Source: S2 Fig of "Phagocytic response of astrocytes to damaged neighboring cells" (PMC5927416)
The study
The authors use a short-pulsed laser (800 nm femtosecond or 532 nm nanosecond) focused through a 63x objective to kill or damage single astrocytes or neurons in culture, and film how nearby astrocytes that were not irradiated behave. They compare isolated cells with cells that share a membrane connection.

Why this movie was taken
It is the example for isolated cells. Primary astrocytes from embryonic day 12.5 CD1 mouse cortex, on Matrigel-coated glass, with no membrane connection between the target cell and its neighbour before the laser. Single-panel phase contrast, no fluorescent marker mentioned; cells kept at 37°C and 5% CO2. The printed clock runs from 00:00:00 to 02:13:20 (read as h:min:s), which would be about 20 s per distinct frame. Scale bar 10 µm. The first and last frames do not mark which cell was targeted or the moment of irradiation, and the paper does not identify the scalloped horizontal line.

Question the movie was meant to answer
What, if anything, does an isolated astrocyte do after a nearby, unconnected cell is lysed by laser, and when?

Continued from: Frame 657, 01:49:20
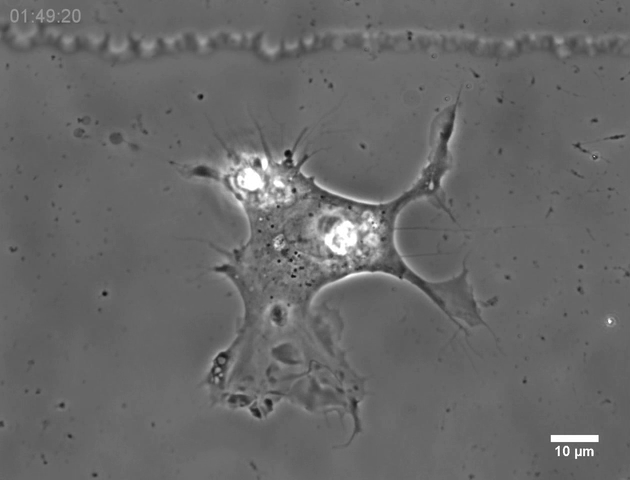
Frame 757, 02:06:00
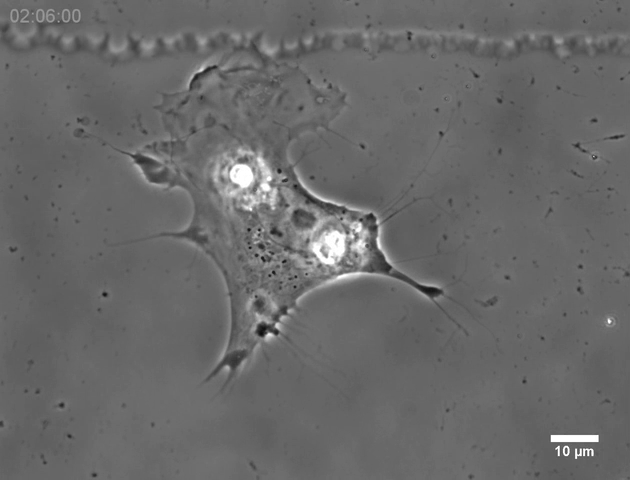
The joined astrocytes reverse polarity again, this time building their main front around the smaller cell's bright core. A veil appears beyond the core by 01:52 and spreads about 20 µm toward the scalloped line, then lifts into dark folds near the line after 02:03, so spreading gives way to ruffling. The core first shifts about 3 µm inward, then about 4 µm back outward with the front. It now sits within continuous-looking cytoplasm, undigested and with no border around it. Engulfment fits best, because living neighbours in the companion movies keep a phase-bright junction, but fusion or respreading of a surviving smaller cell is not excluded.

The opposite lamella curls into a phase-bright-rimmed ruffle and is reeled in about 20 µm, at roughly 2 µm/min. The long process beaded at its tip shortens slowly, then loses about 14 µm between 02:00:40 and 02:03:20, suggesting adhesion failure under myosin tension. A side fan spreads and collapses to a spike. The nucleus moves roughly 5 µm frontward as these anchors release.

These reversals still resemble spontaneous protrusion cycling, now carrying the core along.

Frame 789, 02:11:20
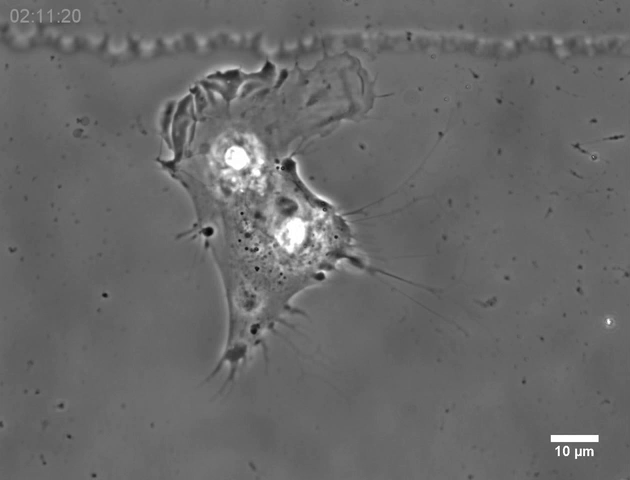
The joined astrocytes keep their front around the smaller cell's bright core, but contraction now spreads through much of it while the rear lets go. The front margin beside the core spreads smoothly until about 02:08, then buckles into radial folds, which gather into thick dark ridges as the edge draws in by 02:11:20. Myosin tension pulling back poorly attached membrane would do this. The neighbouring sector instead gains roughly 6 µm, mostly after 02:09, so actin assembly is still winning there.

The long rear process retracts slowly, then loses about 10 µm between 02:10:40 and 02:11:20, leaving fibres on the glass; its adhesions probably failed under tension. The refractile cluster jumps about 3 µm frontward in the same 40 s, supporting the idea that rear release frees the body. The nucleus and bright core each advance about 4 µm. Two side processes shrink to knots.

The core remains bright and undigested within granular cytoplasm. Its advance with the cell's own contents suggests that it is held inside or firmly bound to the larger astrocyte.

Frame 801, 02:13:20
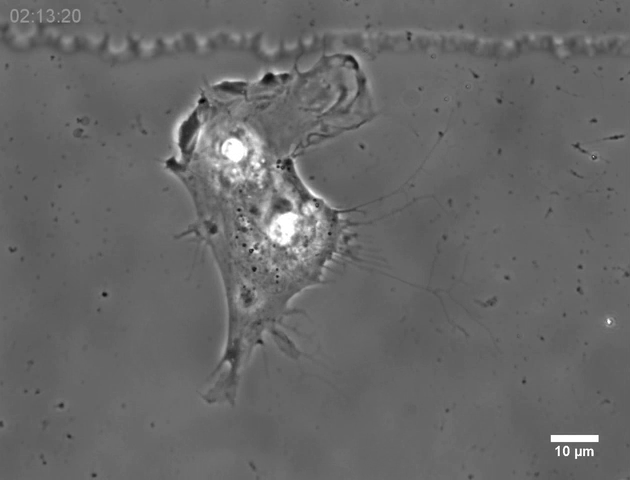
The joined astrocytes end the recording still shifting protrusion between sites. Contraction now wins along the front: the margin beside the bright core draws in by 4-5 µm and its radial folds merge into a few thick ridges. The neighbouring sector stalls, its edge curling into dark folds and curved ruffles, so actin assembly there no longer yields adherent spreading. The side process, already retracting, is absorbed by about 02:12:00, leaving a comb of retraction fibres and a branched trail on the glass. From about 02:12:00 the rear knot flattens into a veil that advances roughly 8-9 µm along its old fibres, again suggesting residual adhesions guide regrowth. The core and the refractile cluster both shift about 2 µm frontward, so the contents move together.

The core remains undigested. In other cultures astrocytes store engulfed dead cells rather than degrade them (PMC3312890), so this does not argue against engulfment, though fusion and respreading cannot be excluded. With a probable but unmarked injury just after 00:12:00, the movie gives me late contact and incorporation, not a response timed against a known laser shot.

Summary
These astrocytes move by balancing actin-driven protrusion, adhesion to the Matrigel and myosin contraction. Initially both were separate and motile. The smaller one hauled in its long process by 00:10:40. Between 00:12:00 and 00:13:20 it lost about half its bright phase signal, gained a refractile nuclear ring and gave up its lamella, while the larger cell's brightness barely changed. Its nuclear ring then shrank from about 8 to 6 µm by 00:36:00. It is probably the damaged cell.

The larger astrocyte kept cycling its fronts. Lamellae spread at about 2 µm/min, ruffled and collapsed onto retraction fibres. Lobes approached the smaller cell to a few micrometres at 00:40:40 and to its halo at 01:06:40, then withdrew. The smaller cell moved closer in sudden steps, including about 12 µm in 20 s at 01:18:00. Their margins abutted by 01:24:00.

A veil and ruffles then surrounded the smaller cell (01:25:00-01:37:40). After that veil collapsed (01:49:20), a new front spread around the bright core (01:52-02:03). The rear released, and the larger cell's body ended nearly 20 µm from its place at 00:56:20. By 02:13:20 the core and granules lay inside one continuous-looking outline.

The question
Partly answered. The larger astrocyte contacts the rounded cell (01:18:00-01:24:00), spreads around it and ends with its core inside a shared outline. Phagocytosis-like uptake is my best reading. The smaller cell had been unspread for about an hour, its nucleus had condensed, and no phase-bright border formed between the two, unlike living neighbours in the companion movies. Retained granules do not argue against lysis, because laser-lysed astrocytes in those movies keep them too.

No flash or mark shows the irradiation. If it fell near 00:12:00, contact took 66-72 min. Astrocytes attached to a laser-lysed cell began phagocytosis after 9 min on average without flow (PMC7686466), and isolated primary astrocytes show a weaker calcium response to a killed neighbour (PMC7481337), so a slow response would fit. However, the facing lobe began by 00:11:20, before the change, and fronts cycled throughout, so directed attraction is unproven. Fusion or respreading also remains possible.

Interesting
1. The smaller cell may have been towed rather than merely approached. It jumped at 01:18:00 while debris stayed fixed, and a linking process shortened by 01:20. In other cultures astrocyte processes adhere to dead cells and gather them (PMC3312890). Moderately sure for the later step, less so for the jump, where flow or a laser push could act. Test: label each membrane differently, inhibit myosin II with blebbistatin, or cut the link.

2. The bright core stayed distinct for about 50 minutes after contact (01:24:00, 02:13:20). Cultured astrocytes reportedly store engulfed dead cells rather than degrade them (PMC3312890), but no internalisation at all would look similar. Unsure. Test: label the target with a pH-sensitive dye, add LAMP1 imaging and confocal z-stacks.

3. Ruffles repeatedly preceded clear vesicles (00:17-00:18, 01:03, 01:15:20), and some formed in the rear lamella far from the smaller cell (01:24:00). This suggests macropinocytosis that is not confined to the target. Fairly sure of the process, unsure of its role. Test: fluorescent dextran uptake with and without EIPA, comparing damaged and undamaged neighbours.

